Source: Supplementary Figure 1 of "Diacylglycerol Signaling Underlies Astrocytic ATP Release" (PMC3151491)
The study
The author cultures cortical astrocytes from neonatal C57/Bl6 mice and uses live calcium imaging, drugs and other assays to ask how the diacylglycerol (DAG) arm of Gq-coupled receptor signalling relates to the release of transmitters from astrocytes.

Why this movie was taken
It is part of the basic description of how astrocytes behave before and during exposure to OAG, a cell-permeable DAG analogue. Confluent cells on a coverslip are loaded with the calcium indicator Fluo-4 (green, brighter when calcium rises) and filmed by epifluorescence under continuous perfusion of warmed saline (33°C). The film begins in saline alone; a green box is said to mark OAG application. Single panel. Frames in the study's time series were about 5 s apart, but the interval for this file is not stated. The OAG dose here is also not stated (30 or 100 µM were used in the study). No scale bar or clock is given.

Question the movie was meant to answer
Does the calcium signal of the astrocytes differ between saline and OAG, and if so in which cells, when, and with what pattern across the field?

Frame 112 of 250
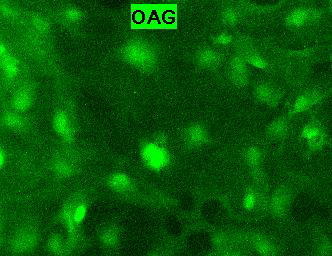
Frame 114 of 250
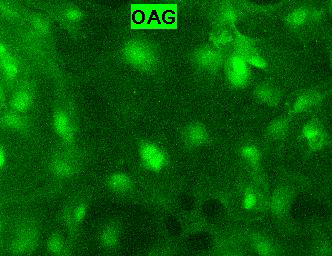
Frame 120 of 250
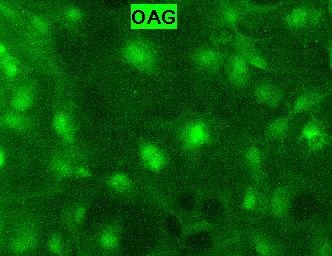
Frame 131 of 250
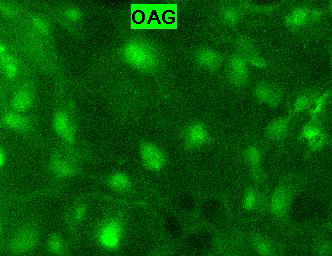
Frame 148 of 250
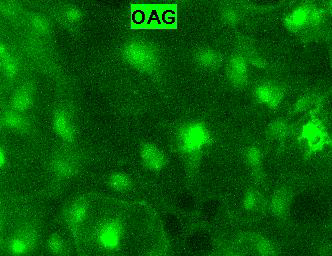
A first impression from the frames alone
Thin lamellae and processes start the calcium events, and the soma follows or stays quiet. Seen: waves in the sheet start as small isolated patches (about frames 124 and 153) before a broad band fills. The process beside the central cells leads its soma at 110-112 and again at 154-155. At 112 the process is bright while its soma is barely raised. Known: thin compartments have a high surface-to-volume ratio, so a given membrane entry raises calcium more there. Inference: a DAG-gated entry current could trigger release first in thin regions, making them the initiation zones under OAG.

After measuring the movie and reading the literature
Calcium waves start off-soma, as area predicts
In this one film of mouse astrocytes given a diacylglycerol-like drug, a few calcium waves clearly start in a thin part of the cell before the cell body lights up, but over 16 cell bodies this happened no more often (23 of 46 rises) than for equally sized patches of thin sheet (116 of 211), so thin regions are not shown to be special starting zones.

The tests that would settle cause cannot be run here: this field has no calcium-free, P2, TRPC or IP3-receptor condition, no membrane label, and the paper has no second movie. What follows concerns order in one film, 16 somata, under OAG.

Flat astrocytes in culture spread most of their area as thin sheet, with the cell body a small thick island. The first reader saw calcium begin in thin parts and proposed that membrane entry there makes them start zones.

The individual sightings largely hold. In the process beside the central cells, the middle and tip rose 83-87% at frame 110 while the soma changed by 1%; the soma fired at 111. At 154 the stretch beside the soma rose first. At 101 the order is unresolved, so the process leads in 2 of 3 events. In the sheet, isolated patches preceded a band in 2 of 2 events (124, 153-154), with the upper soma rising only 11-18%. At 112 the soma is not quiet: it is decaying from its peak at 111. Drift, duplicates and saturation do not explain the leads.

The general claim fails its control. Surroundings were active one frame before the soma in 23 of 46 onsets. Soma-shaped patches placed in thin sheet gave 116 of 211 and 82 of 152. Three of four analysis settings put somata below sham and one slightly above. Delaying all somata by one frame gave 41 of 46. Delaying half gave 59-80% and a quarter 52-70%, against an observed range of 33-61%. A lag in most somata is therefore disfavoured; a lag in a minority is not excluded, and 20 of 46 orders are tied at about 5 s sampling. Time-shifted surroundings led in only 2-15%, so the leads are genuine local spread. Start sites were neither depleted in somata (17 of 102) nor clustered.

The entry mechanism is disfavoured by the source paper's other fields: oscillations persist without external calcium (Fig 1e, 4b) and are largely lost with P2 block, apyrase or bafilomycin (Fig 2, 5a); entry appears as a slow rise under calphostin C (Fig 4c-d). I infer, without direct test, store-released waves nucleating at scattered points, probably triggered by ATP, at about 70%. Some sheet patches, and the 117 event, may be neighbouring cells.

The paper does not report order within cells; all six figures were viewed. Process-before-soma calcium is known in vivo (PMC11649242; PMC11089000) and local nucleation has been modelled (PMC3706728). What remains new is a small culture example under OAG.

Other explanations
1. DAG-gated membrane entry starts events in thin, high surface-to-volume regions (first reader). For: 2 of 3 process events lead, with larger fractional rises in process than soma. Against: responses are not reduced in calcium-free saline (Fig 1e, P = 0.25, n = 5; Fig 4b); P2 block, apyrase and bafilomycin largely remove them (Fig 2, 5a); calphostin C abolishes the oscillations and leaves only a slow entry-dependent rise (Fig 4c-d); no excess over sham (23 of 46 versus 116 of 211). Not tested on this field. About 5%.

2. Patch and band belong to overlapping or neighbouring cells. For: confluent, unlabelled; at 117 the process region fires with another soma; sheet events raise the upper soma only 11-18%. Against: at 110-111 and 154-155 the signal is continuous with the soma. About 40% for the sheet events, 10% for the process events; compatible with the best explanation.

3. Thickness or threshold artefact. Against: at 110 soma +1 versus process +57 counts; normalised analysis gives the same conclusion. About 5% for the leads.

4. Drift, focus or spliced frames. Against: a check, and the changes are local. Below 2%.

5. A real process-first lag in a minority of somata. The partial-delay test does not exclude a quarter. About 20%.

6. A preferred proximal start site in the process cell. For: 101 and 154 share a centroid within 2 px. Against: 110 starts about 20 px away; starts are unclustered field-wide. Cannot be decided from three events.

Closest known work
Nearest: PMC11649242 (opened at passages): mouse cortex in vivo, calcium begins in the arborization, precedes the soma, and reaches it only when more than about 23% of the arbor is active; IP3R2 needed. Same: process before soma, soma sometimes quiet. Differs: branched, labelled astrocytes, sensory input. What is left as new here: only that isolated starts and soma-sparing waves also occur under OAG in flat cultured astrocytes, one field.

PMC3151491 (source, opened): same film; cell-level oscillations, store origin, no subcellular order.
PMC11089000 (opened at passages): centripetal spread over seconds in vivo in hippocampus, some somata without delay.
PMC3706728 (opened at passages): model of local nucleation growing to whole-cell signals through IP3 and ATP; closest to my explanation.
PMC2762904 (opened at passages): method for near-membrane versus global calcium in cultured astrocytes; no OAG, no order reported in those passages.
PMC8533159 (opened at passages): review of entry routes, including TRP channels; IP3 store release the most studied.
PMC6482266 (opened at passages): model with distal starts reaching the soma.
Abstract only: PMC7957061, PMC6102320. Ten searches found no paper on OAG start sites within cultured astrocytes. Hisatsune et al. (source ref 19) not opened.

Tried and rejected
- First onset-order table: 36 of 75 soma onsets with earlier ring activity, against 8-21 under time shifts. Shows local spread but not a special role for thin regions, because a large ring catches any passing wave. Replaced by sham patches.
- Time shifts repeated for the 16 somata: 2-15% against 50%; same limit.
- My earlier claim of three different start places in the process cell: narrowed to at least two after a check.
- My earlier claim that any consistent lag would be seen: narrowed, since a lag in a quarter of somata would not.
- Space-time components with a rolling baseline merged cells (one of 41,013 px); not used for event counts.
- First ROI traces had a contaminated baseline; redone in a check.
- Shifted-mask test includes inactive areas, so 17% versus 4-15% is taken only as no depletion in somata, not as soma-first.
- Ring width and normalisation varied: three of four settings put somata below sham, one slightly above (58% versus 55%).

